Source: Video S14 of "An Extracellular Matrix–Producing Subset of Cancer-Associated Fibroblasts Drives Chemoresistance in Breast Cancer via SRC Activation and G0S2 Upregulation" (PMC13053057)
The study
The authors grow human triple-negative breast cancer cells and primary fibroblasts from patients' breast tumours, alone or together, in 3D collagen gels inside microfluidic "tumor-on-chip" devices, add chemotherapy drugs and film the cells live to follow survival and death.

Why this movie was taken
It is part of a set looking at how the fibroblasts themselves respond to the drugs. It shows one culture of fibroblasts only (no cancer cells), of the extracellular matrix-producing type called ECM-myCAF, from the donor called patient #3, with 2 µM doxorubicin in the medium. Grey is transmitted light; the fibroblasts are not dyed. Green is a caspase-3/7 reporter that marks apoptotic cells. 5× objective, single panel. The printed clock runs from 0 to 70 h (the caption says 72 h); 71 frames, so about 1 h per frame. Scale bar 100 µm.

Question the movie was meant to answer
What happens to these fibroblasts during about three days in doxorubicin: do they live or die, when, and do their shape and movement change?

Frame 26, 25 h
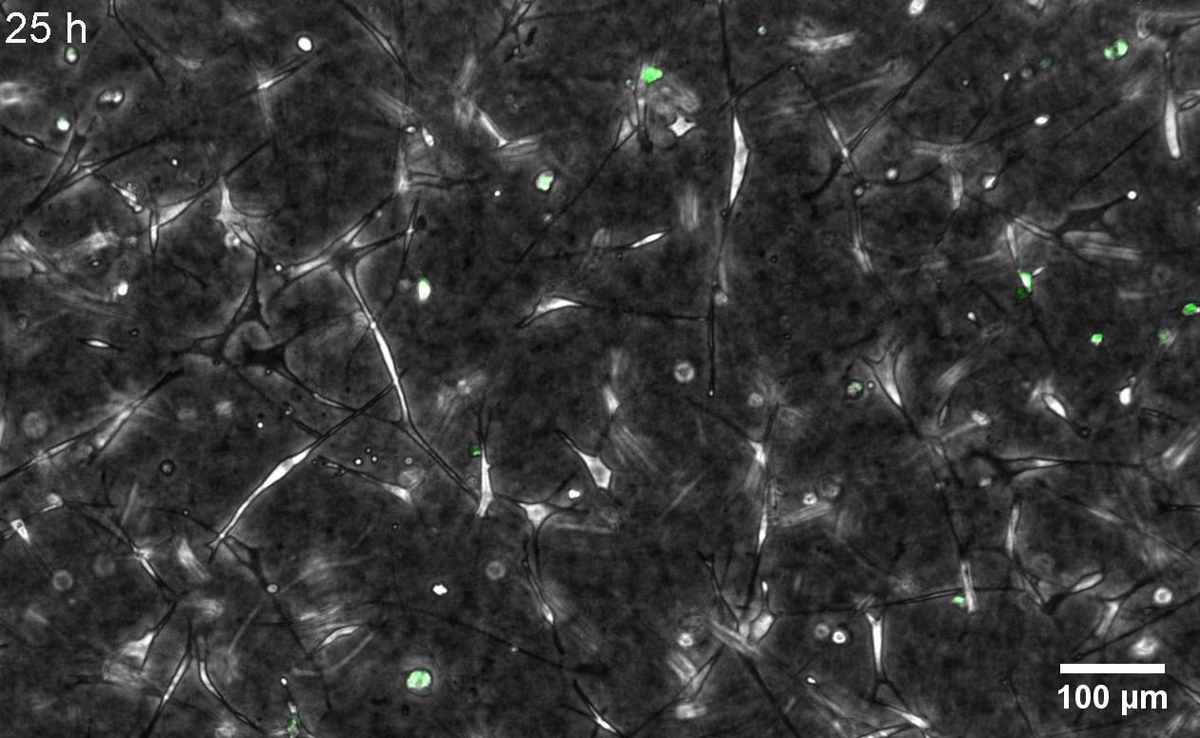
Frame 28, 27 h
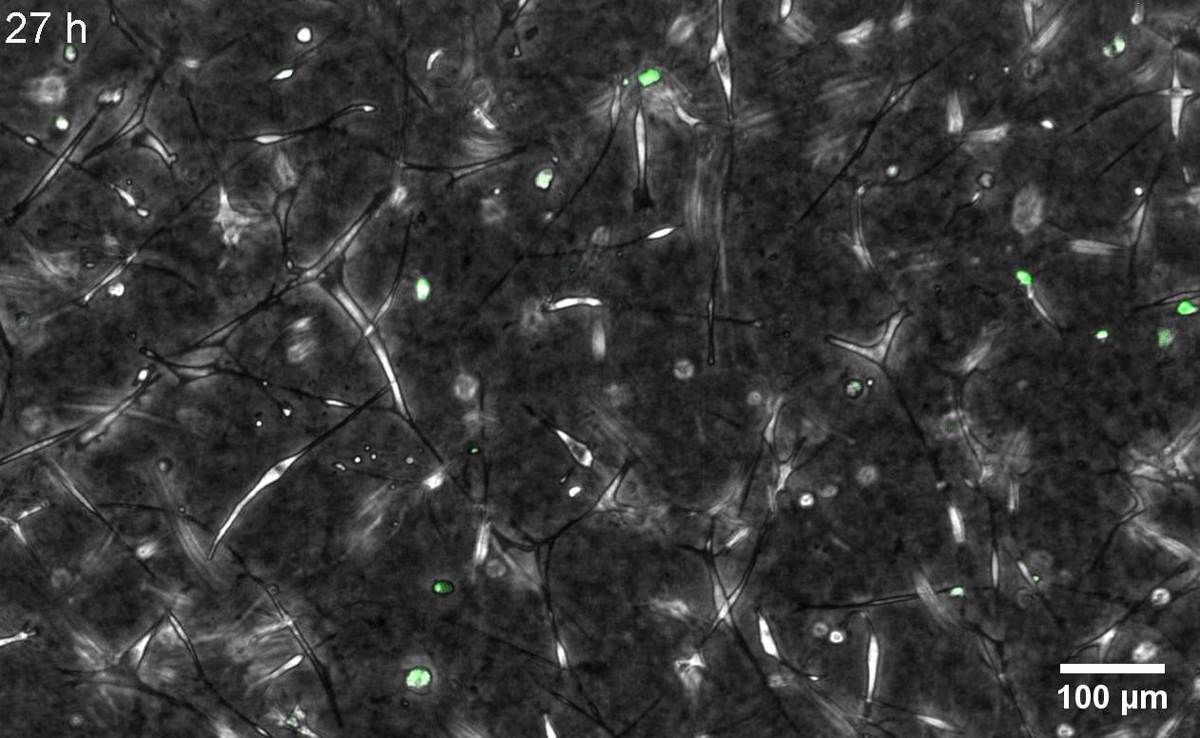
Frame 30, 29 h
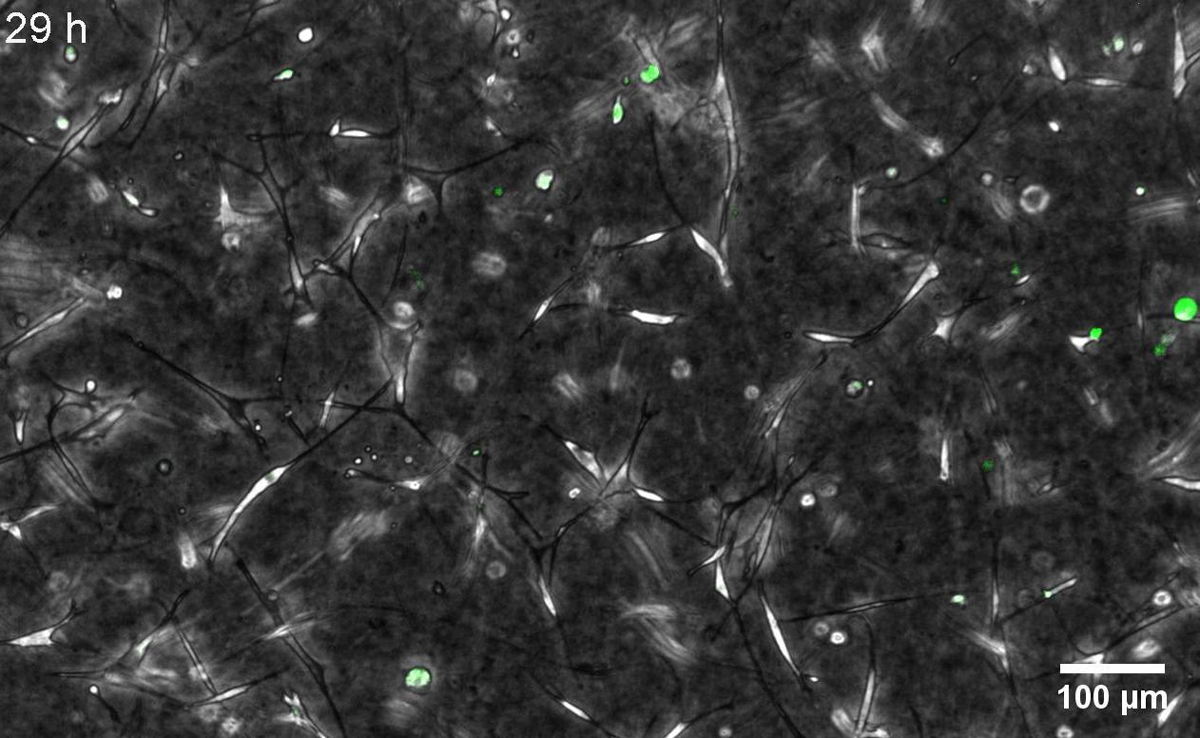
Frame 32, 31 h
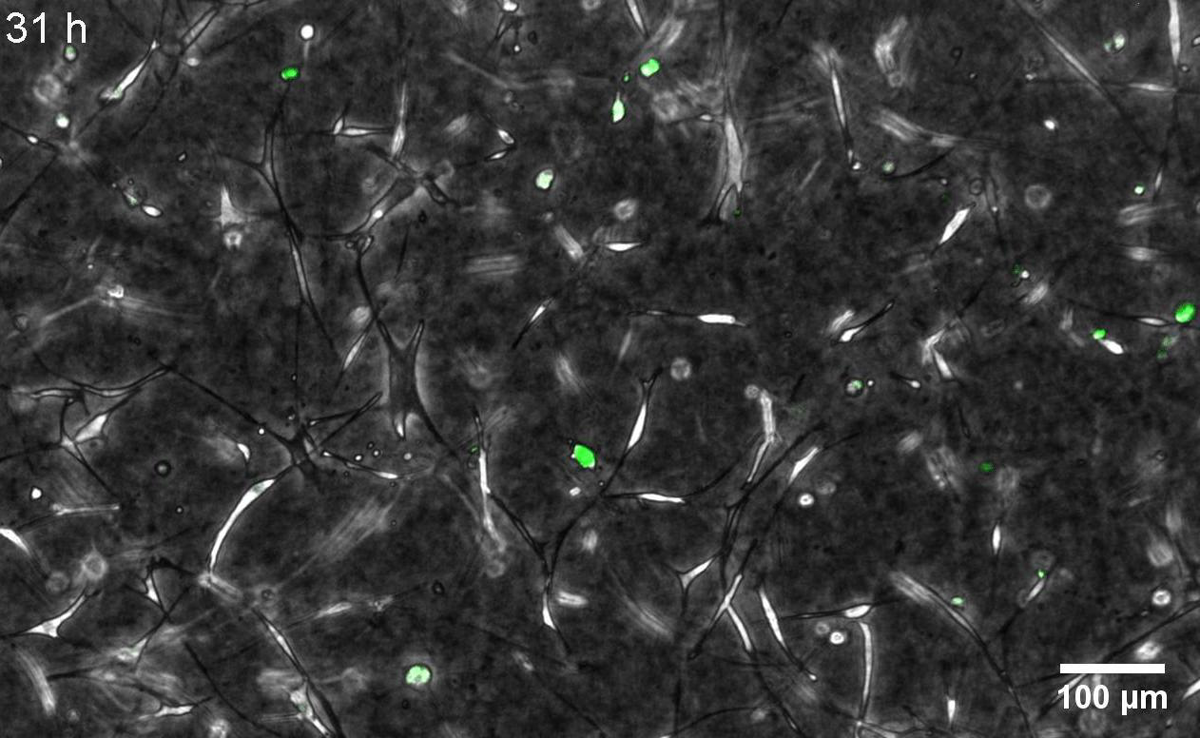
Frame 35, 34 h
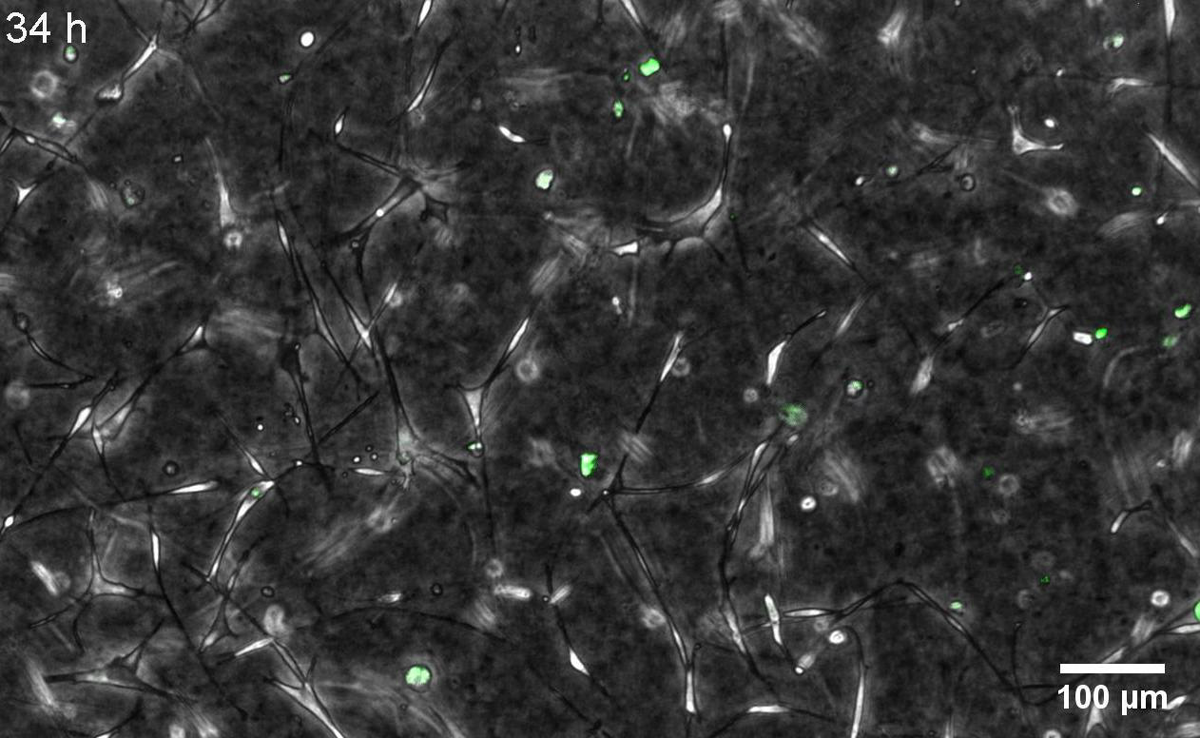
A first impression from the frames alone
An oval inside a spread, nearly stationary fibroblast is visible before it fills with caspase-3/7 signal. Seen: this spindle holds almost the same place and shape from about 18 to 30 h while its neighbours rebuild hourly. A darker oval is already visible in its body around 26-28 h, without clear label. Faint signal then occupies that oval from about 29 h and strengthens to 34 h, with no labelled body visibly arriving. Inference: onset in place fits the cell's own nucleus acquiring signal (sublethal caspase activity, or doxorubicin fluorescence) better than uptake of an already positive corpse. An unlabelled engulfed body that later became positive remains possible. Low motility before labelling may also mark a stressed cell state.

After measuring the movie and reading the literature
Spread fibroblasts stay alive-looking with death-reporter signal
In doxorubicin, a dark nucleus-like oval inside one spread fibroblast slowly turns green with a cell-death reporter, yet the cell stays spread and keeps changing shape for 41 more hours; about six other cells in the same field look similar, but what the green means was not tested.

The cause of this signal was not tested. There is no nuclear dye, caspase inhibitor or reporter-free doxorubicin culture, so what follows separates what is seen from what is inferred.

Seen: a spindle left of centre shows a dark oval at 25-28 h with no displayed green. From 29 h green appears on that oval and climbs over about five hours to a plateau. No labelled body is seen arriving. Bright cell bodies are saturated and hide green, and green is floored at zero, so the onset is a threshold crossing; but from 33 h unsaturated pixels beside the oval lack green, so the confinement is real. The first reader's 'nearly stationary' does not hold: the bright body travelled about 75-80 px between frames 19 and 33, and other spindles could not be tracked well enough to compare speeds.

The label stays with the same spread, shape-changing cell to 70 h, 41 h after onset, peaking near 45 h and then fading. Seven spread cells, this one included, carry such a label among the 40 green tracks viewed of 49. Clear cases were 0 among 40 of 60 tracks in the untreated culture of the same donor, 0 among 40 of 198 in a sensitive donor under doxorubicin, and 0 among 27 of 27 under paclitaxel, with two ambiguous in the first and three in the last. Scoring was by eye, unblinded, one field each, and display gain may differ.

Inferred: the oval is most likely the cell's own nucleus (about 70-75%) and the signal most likely caspase activity (about 65-70%); both together are about even odds. Several measurements go against this. At 34-37 h the object is a compact ringed round body, as an engulfed body would be. One of the other six cells had a green body beside it just before its label began, and another was already green when its track began. Unlabelled spindles in this movie seldom show a dark oval, though a few untreated cells do. Automatic mobility counts ran opposite to the visual result (27 mobile tracks untreated, 18 treated). Doxorubicin's own fluorescence remains a serious rival, weakened by onsets staggered from 29 to 59 h in few cells.

The source paper's Fig. 3 sorts fibroblasts into alive and dead, and no passage read mentions living reporter-positive cells. Surviving sublethal caspase activity is established with proper controls in other cells. What is left as new is the setting: primary fibroblasts staying spread in continuous drug. The practical warning is that green alone may not mean dead.

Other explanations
1. Engulfed corpse or unlabelled body that later became positive: about 20%. For: ringed round form at f35-38; a green body beside one of the other cells before its label; green corpses next to or inside spread cells in S16 (862,414; 509,295). Against: no labelled arrival in the cell examined; the object later becomes a cell-conforming oval; S13 has at least as many green blobs (26-37 per sampled frame after 24 h against 15-28 in S14) without a clear case.
2. Doxorubicin fluorescence in the nucleus: about 15-20%. For: nucleus-like place; clear cases only with drug; the GFP cube passes 500-550 nm and the drug's emission has a weak tail there (established knowledge). Against: few cells, staggered from 29 to 59 h, though the drug enters nuclei within hours (established knowledge); not seen in S15. Late selective accumulation is not excluded.
3. Ordinary slow apoptosis, not yet completed (overlaps with the caspase reading): about 15%. Cells were still spread when last seen; death after 70 h was not filmed.
4. Saturation or compression creating the localisation: under 5% from frame 34; partly affects frames 30-33.
5. Overlap with another cell in z: about 5%; the label follows this cell for 41 h.

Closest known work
Nearest opened: PMC4352766 (Ichim 2015): limited MOMP gives sublethal caspase activity in viable reporter-positive cells that survive and form colonies. Same: reporter-positive living cells. Differs: ABT-737, mainly HeLa, another reporter, with inhibitor and non-cleavable controls that are missing here.
PMC10290709 (opened): breast cancer cells survive adriamycin-induced executioner-caspase activation, live-imaged. Differs: cancer cells with lineage reporter, shrink and recover after drug removal.
PMC11329656 (opened): sublethal apoptotic signals activate CAD and drive senescence, including in human fibroblasts; doxorubicin tested, with minor CAD effect in WI-38 on one marker. Differs: no live single-cell caspase imaging in passages read.
PMC9942801 (opened; survival result from abstract): survival of direct caspase-3 activation in engineered HeLa.
Left as new, if the reading holds: the cell type (primary breast ECM-myCAFs in 3D collagen), drug still present, and cells staying spread while labelled.

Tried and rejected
Arrival of a labelled corpse, frames 20-36: none seen in this cell. Saturation as sole cause: rejected from frame 34. 'Nearly stationary': contradicted by 75-80 px travel f19-f33; the comparison with other cells failed because spindle tracks were fragmentary. Mobility of green tracks does not identify live cells: S13 gave 27 'mobile' tracks against 18 in S14, opposite to the visual result, and by eye those in S13 are nearly all jostled corpses. S4: no obvious green spindle nuclei, but too crowded to be a fair test. The one search for drug fluorescence in caspase imaging found nothing relevant. A frame-by-frame check of the other six onsets and a blinded count were not done; the call budget is spent.

